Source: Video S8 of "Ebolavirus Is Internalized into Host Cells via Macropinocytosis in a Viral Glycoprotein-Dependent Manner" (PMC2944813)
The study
The authors add fluorescently labelled Ebola particles (biologically contained virus or virus-like particles) to cultured Vero cells (African green monkey kidney epithelial cells), follow the particles by live confocal microscopy, and test which uptake route they use.

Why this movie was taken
It is the no-virus control for a matching movie in which labelled virus was added to cells of the same kind. Vero cells expressing eGFP-actin (green, reports actin) were placed on ice, then incubated at 37°C on the microscope stage and filmed. No virus was added and green is the only marker. Single panel, confocal laser scanning microscope, 40x objective. The caption gives one image every 10 s for 10 min, which fits the 60 frames; the legend of the related still figure says every 15 s over 10 min. No clock or scale bar is printed in the frames shown, and the scale is not stated for the movie.

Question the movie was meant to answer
What do actin and the cell surface do during 10 min at 37°C after cooling, when no virus is present?

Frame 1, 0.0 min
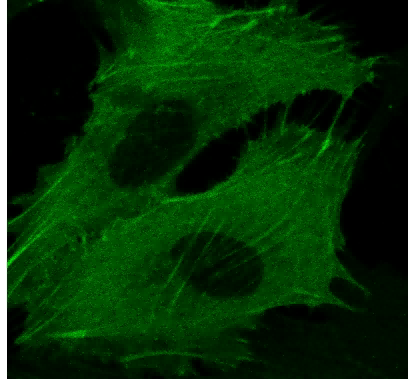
Two neighbouring Vero cells, flat and well spread, carry eGFP-actin, which reports both the soluble actin pool and the filaments built from it. Such epithelial cells anchor to the substrate through focal adhesions, and myosin II pulls on the stress fibres between them. At the cell edge, Arp2/3 and formins can assemble actin into lamellipodia, ruffles or filopodia. In other work, ruffles that fold back and close trap fluid in macropinosomes, an uptake route some viruses exploit. Cold slows actin turnover and membrane traffic, so rewarming without virus tests how much surface activity the cells generate unprompted.

At this first time point the cells are in a contractile, adherent state. Straight stress fibres run through both cells and cross the nuclear region of the lower one, while a diffuse signal fills the cytoplasm and is weaker over the nuclei. Concave margins edged with actin suggest tension between anchor points. Thin actin-containing strands span the gap between the cells, probably retraction fibres or filopodia left attached as the edges drew apart. Neither cell shows an obvious broad ruffle or an actin-ringed vacuole in this optical section, so the stress fibres evidently persist after cooling; one frame cannot show whether they are turning over.

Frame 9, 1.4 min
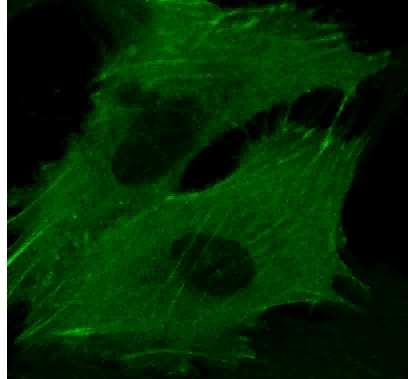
The two cells stay adherent and under tension as they rewarm, with only small adjustments at their edges. The main stress fibres keep their positions and orientation, as does the thick actin strand bridging the cells, so their anchorage is stable on this timescale. Subunits could still be exchanging within those filaments without changing their layout.

The enclosed gap between the cells loses about 7% of its area, probably because the margins creep inward through modest actin assembly or relaxed edge tension. The edges are therefore not drawing apart now, although the strands could still be remnants of earlier retraction. The upper cell's ragged tip beyond the bridging strand becomes a longer, more pointed projection, consistent with local protrusion. At that cell's far margin, beside the thick stress fibres, faint actin begins to gather by about 1.2 min.

A rounded patch beside the upper nucleus turns actin-poor during this interval. It has no actin rim, so it is probably an organelle cluster or nuclear lobe coming into the plane rather than a new macropinosome. Fainter fibres over the lower nucleus and the overall dimming are not good evidence of actin disassembly, since focus drift and bleaching could explain both. Scattered actin-bright puncta near the cells' lower overlap are too small to identify, and no broad ruffle or actin-ringed vacuole appears.

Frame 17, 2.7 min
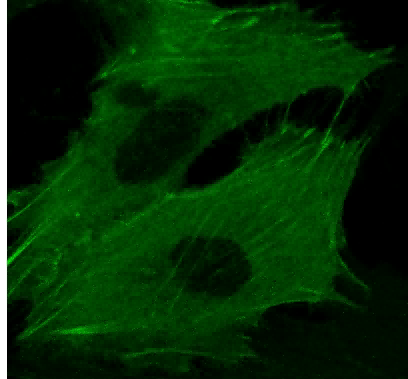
The cells are now building small, local actin structures without any virus, while their contractile framework stays put. Near the cells' lower overlap, where earlier there were only scattered puncta, actin gathers into a faint curved line by about 1.9 min. It then strengthens and bends into an open, irregular loop by 2.5 to 2.7 min. Assembly over tens of seconds fits branched, probably Arp2/3-driven polymerisation in a small dorsal ruffle or cup. The leading edge of one cell sliding over the other could look the same in a single optical section. The loop has not visibly closed or moved inward, so it is not evidence of a macropinosome.

At the upper cell's margin, beside the thick stress fibres, the faint actin seen earlier builds into a small curl by about 2.0 min, peaks near 2.4 min and is just starting to dim by 2.7 min, probably a peripheral ruffle. That cell's pointed tip splits into two prongs by about 2.0 min, as two neighbouring protrusions extend side by side. The stress fibres and bridging strand hold their layout, so this remodelling does not require the cells to lose anchorage. Spontaneous ruffling after rewarming is therefore likely, though limited.

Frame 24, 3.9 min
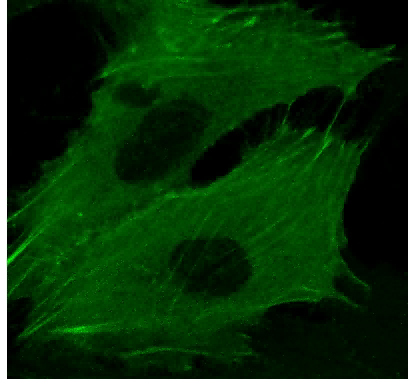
The cells are taking down the small actin structures they had just built, so this surface activity is short-lived. The loop near the lower overlap thins from 2.9 min and by about 3.4 min has broken into scattered patches, one of which brightens again briefly around 3.7 min. The peripheral curl beside the thick stress fibres is mostly gone by about 3.1 min, so it lasted roughly two minutes from its first faint build-up. Neighbouring stress fibres stay sharp, which argues for real disassembly over focus drift. Probably nucleation stopped and cofilin-type severing returned subunits to the soluble pool. No closed ring moves inward, which favours a failed ruffle over a macropinosome, though a single plane could miss closure.

Elsewhere the upper cell is steadier. A hazy, curved actin patch far from the overlap was already present and stays much as it was, so it is not a new ruffle. The two-pronged tip remains, and its prong nearer the gap gains actin from about 3.4 min, consistent with continued local assembly. The intercellular gap loses about a further 10% of its area, shortening at its closed end, while the main anchorage is unchanged.

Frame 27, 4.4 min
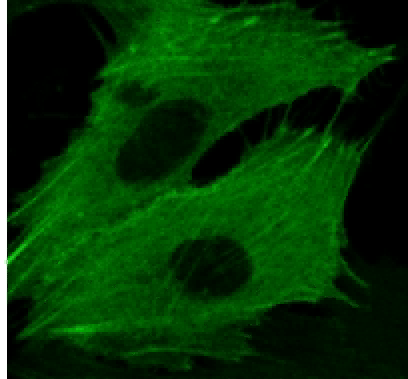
The cells keep their anchorage and tension while the gap between them goes on closing, and no new ruffle or cup replaces the one that collapsed. The gap loses about 4% of its area in this half minute, with its closed end still edging forward. Stress fibres, the bridging strand and the two-pronged tip hold their layout. An actin-lined seam runs from the closed end of the gap toward the overlap and keeps its course, so it is probably a lamella edge or cell-cell contact rather than a ruffle.

The cytoplasm of both cells brightens while the nuclei stay dark and their outlines sharpen. Cells are unlikely to gain actin everywhere within 30 s. The optical section more likely sits a little higher, in thicker cytoplasm, although thickening of the cells themselves would look similar. The video compression refreshes the picture here, so the jump probably gathers up a slower change. Thin strands also become clearer now at the upper cell's outer margin and beyond the lower cell's corner, probably existing tethers revealed rather than new growth. The same shift could hide the fading overlap puncta, so their disassembly at this point is uncertain. No actin-ringed vacuole is visible.

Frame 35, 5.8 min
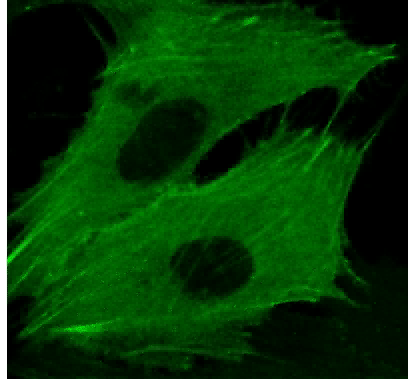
The cells keep drawing together along the line where they meet, and their visible remodelling is largely confined there while the anchored contractile framework holds. The gap loses about 8% of its area and its closed end creeps forward. A higher optical plane through thin, sloping margins would be expected to widen the gap, so real spreading, contact growth or overlap is likelier. The actin-lined seam keeps its overall course, but its lower end, near the overlap, gathers a slightly thicker ridge, clearest around 5.3 min. Actin-poor notches on the upper cell's side change shape and become fewer after about 5.1 min. This fits small protrusion and withdrawal along a lamella edge lying over or against its neighbour, probably with brief Arp2/3-driven assembly. Junctional markers would be needed to tell contact from overlap.

At the upper cell's outer margin, the thin tether seen earlier grows clearer, and the patch beside the upper nucleus starts to fill in, as a slowly rising focal plane would produce. Stress fibres, the bridging strand and the two-pronged tip persist, so tension and adhesion appear steady. The fine specks in the lower cell cannot be followed as vesicles. No closed actin ring forms in this plane, so unprompted surface activity remains small and local.

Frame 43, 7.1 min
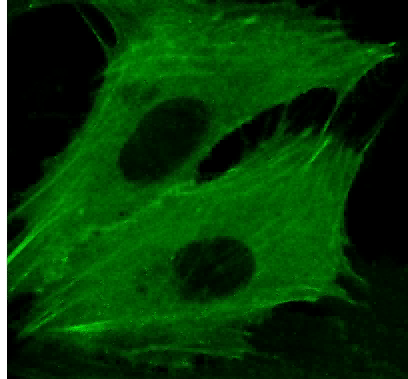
The cells are again assembling actin at their lower overlap, where the earlier loop collapsed, while their anchored stress fibres and bridging strand hold. A patchy cluster of actin appears there from about 5.9 to 6.1 min and persists to 7.1 min without closing into a ring. Fibres over the lower nucleus are still clear when it first appears, so a focus shift is a less likely cause. The overlap is probably a site where Arp2/3-driven ruffling can restart, though a lamella sliding over its neighbour remains possible.

Along the seam, cytoplasm or lamella fills more of the actin-poor notches on the upper cell's side, leaving small dark spots, while the gap loses about a further 8% of its area. Both fit slight local spreading along the contact. Near the lower nucleus, small actin-poor spots become clearer by 6.9 min, although most fibres over that nucleus remain visible, and the larger patch beside the upper nucleus fills in. The plane may be rising slowly past these bodies. The small spots have no actin rim and are probably organelles or vesicles excluding cytoplasm, not evidence of new macropinosomes.

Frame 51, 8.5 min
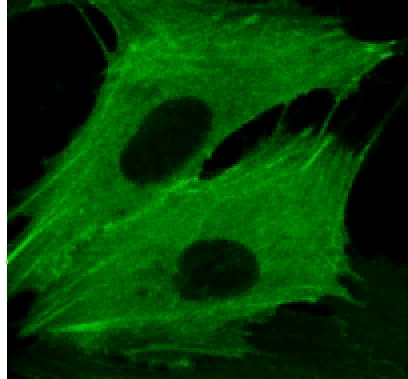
The cells continue to close the gap between them and shift modest actin assembly along their line of contact, again without closing a ring. The gap loses about 12% of its area and its closed end advances. The actin ridge at the seam's upper end is not new. It continues the actin-lined margin that edged the closed end from the start, and that margin now lies along the seam as the gap retreats past it. It looks only slightly stronger at about 8.1 min. Contact growth, lamella overlap or tension bundling filaments could maintain it.

At the lower overlap, the patchy cluster changes from bright puncta to a faint, irregular curve by about 7.8 min and keeps roughly that form to 8.5 min. This fits another small ruffle that turns over in place, with no sign of inward movement.

The fibres over the lower nucleus and the fine strands in the gap fade together from about 8.1 min, so a higher optical plane probably accounts for both, and it may exaggerate the actin-poor clefts at the cells' lower margins. The compressed recording could make a slower fade look sudden. The peripheral stress fibres, bridging strand and two-pronged tip hold. The pale spots beside the lower nucleus still lack actin rims, so nothing yet supports macropinosome formation without virus.

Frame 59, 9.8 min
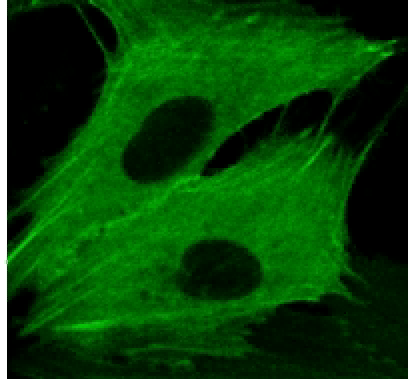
The cells end the film anchored and tense, with visible actin remodelling still mostly along the line where they meet. The gap loses about another 12% of its area as the upper cell's ragged margin at its closed end smooths and edges inward, and the actin ridge along the seam runs continuously into that end. This fits slight local spreading or filament bundling along a contact, though overlap remains possible.

At the lower overlap, the faint curve loosens into haze and patches after about 9 min, with no new loop, so the last small ruffle has probably turned over. The pale spots beside the lower nucleus shift slightly with it and still lack actin rims, as expected of organelles displaced with the nucleus, although a focus change could contribute.

The peripheral stress fibres, the bridging strand and the two-pronged tip hold, whereas fibres over the lower nucleus remain faint and cytoplasmic signal keeps rising, consistent with a higher optical plane or thicker cells. Without virus, then, these two cells show only brief, local ruffling after rewarming. One plane and an actin marker cannot exclude uptake elsewhere, but no macropinosome is seen forming.

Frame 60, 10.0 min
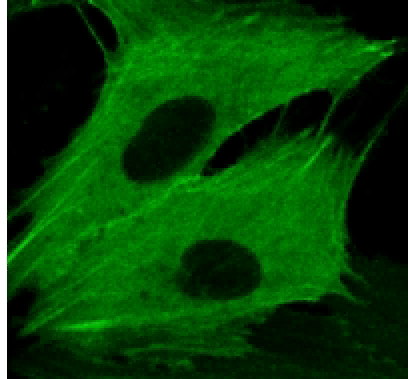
The cells do not visibly change their organisation over these last seconds: they stay anchored and tense, with no new ruffle, cup or closed actin ring. The actin ridge still runs along the seam into the closed end of the gap. The gap's margins barely move, which is too short a test to say whether the spreading has stopped. Filaments and the pale spots beside the lower nucleus look essentially as they did, so neither assembly nor focus shift needs to be invoked.

The persistence of the ridge, after the earlier loop and puncta came and went, suggests that the contact line carries a more stable actin bundle than the ruffles did. Tension across a cell-cell contact could maintain it, though an overlapping lamella edge remains possible. As the no-virus baseline, these cells keep their peripheral stress fibres and ruffle only briefly and locally.

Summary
Actin filaments pulled by myosin and anchored at adhesions keep Vero cells spread and tense, while filament assembly at their edges makes protrusions that turn over. Over these 10 min, the two cells kept their peripheral stress fibres, and the strand between them stayed attached but looked thinner by the end. Against that stable frame, actin gathered at their lower overlap into an open loop by 2.5 to 2.7 min, which broke up by about 3.4 min. A small curl at the upper cell's margin built from about 1.2 min, peaked near 2.4 min and was mostly gone by 3.1 min. Puncta returned at the overlap around 5.9 to 6.1 min, formed a faint curve by 7.8 min and softened after about 9 min. These look like small Arp2/3-driven ruffles, although sliding lamellae could look similar. A steadier actin ridge lined the closed end of the gap from the start and came to lie along the seam as the gap retreated. The gap closed steadily, without a clear pause, and lost about half its area. Fibres over the lower nucleus faded while its outline sharpened and the cytoplasm brightened, suggesting upward focus drift, perhaps with some cell thickening, rather than wholesale disassembly.

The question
Partly answered. Without virus, these cells made only small, short-lived actin ruffles, kept their main contractile fibres and crept together along their contact. The loop at 2.7 min, its absence at 5.8 min, and the haze without a loop at 10.0 min show this best. No actin-rimmed vacuole was seen forming. In the matching movie with virus, one cell shows broad, folding ruffles and closed actin rings at a free edge, so such structures are easy to recognise with this marker. But its ruffles are already present in the first frame, and it shows one cell and a different kind of edge. Other work reports that Ebola glycoprotein on pseudotyped particles induces ruffling and uptake by macropinocytosis (PMC3528284). Here, two cells, one drifting plane and no membrane or fluid marker mean that closure or uptake elsewhere could be missed. There is also no unchilled comparison, so the movie cannot separate a rewarming response from ordinary activity. Whether virus increases ruffling needs counts from many cells.

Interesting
First, the gap shortens by advance of its closed end, as if the cells were zipping together. This could be contact growth or lamella overlap. The shortening is fairly certain, the mechanism is not. Labelled E-cadherin with z-stacks, with and without Arp2/3 inhibition, would test it.

Second, the upper cell's outer margin changes from ragged to smoother and shifts inward, mainly after about 4 min, while a thin tether there becomes clear and its nucleus moves toward the gap. This could be contraction or polarised movement; confidence is moderate, because focus drift contributes. Focus-locked imaging with paxillin and nuclear markers, plus a myosin inhibitor, would help.

Third, an actin-poor patch beside the upper nucleus emerges over the first 2 min, is nearly as dark as the nucleus until about 4.6 min, and is faint by 8.5 min. It lacks an actin rim and may be an organelle cluster or a nuclear lobe passing through the plane. Confidence in its identity is low; z-stacks with DNA, organelle and fluid-phase dextran labels would distinguish these.

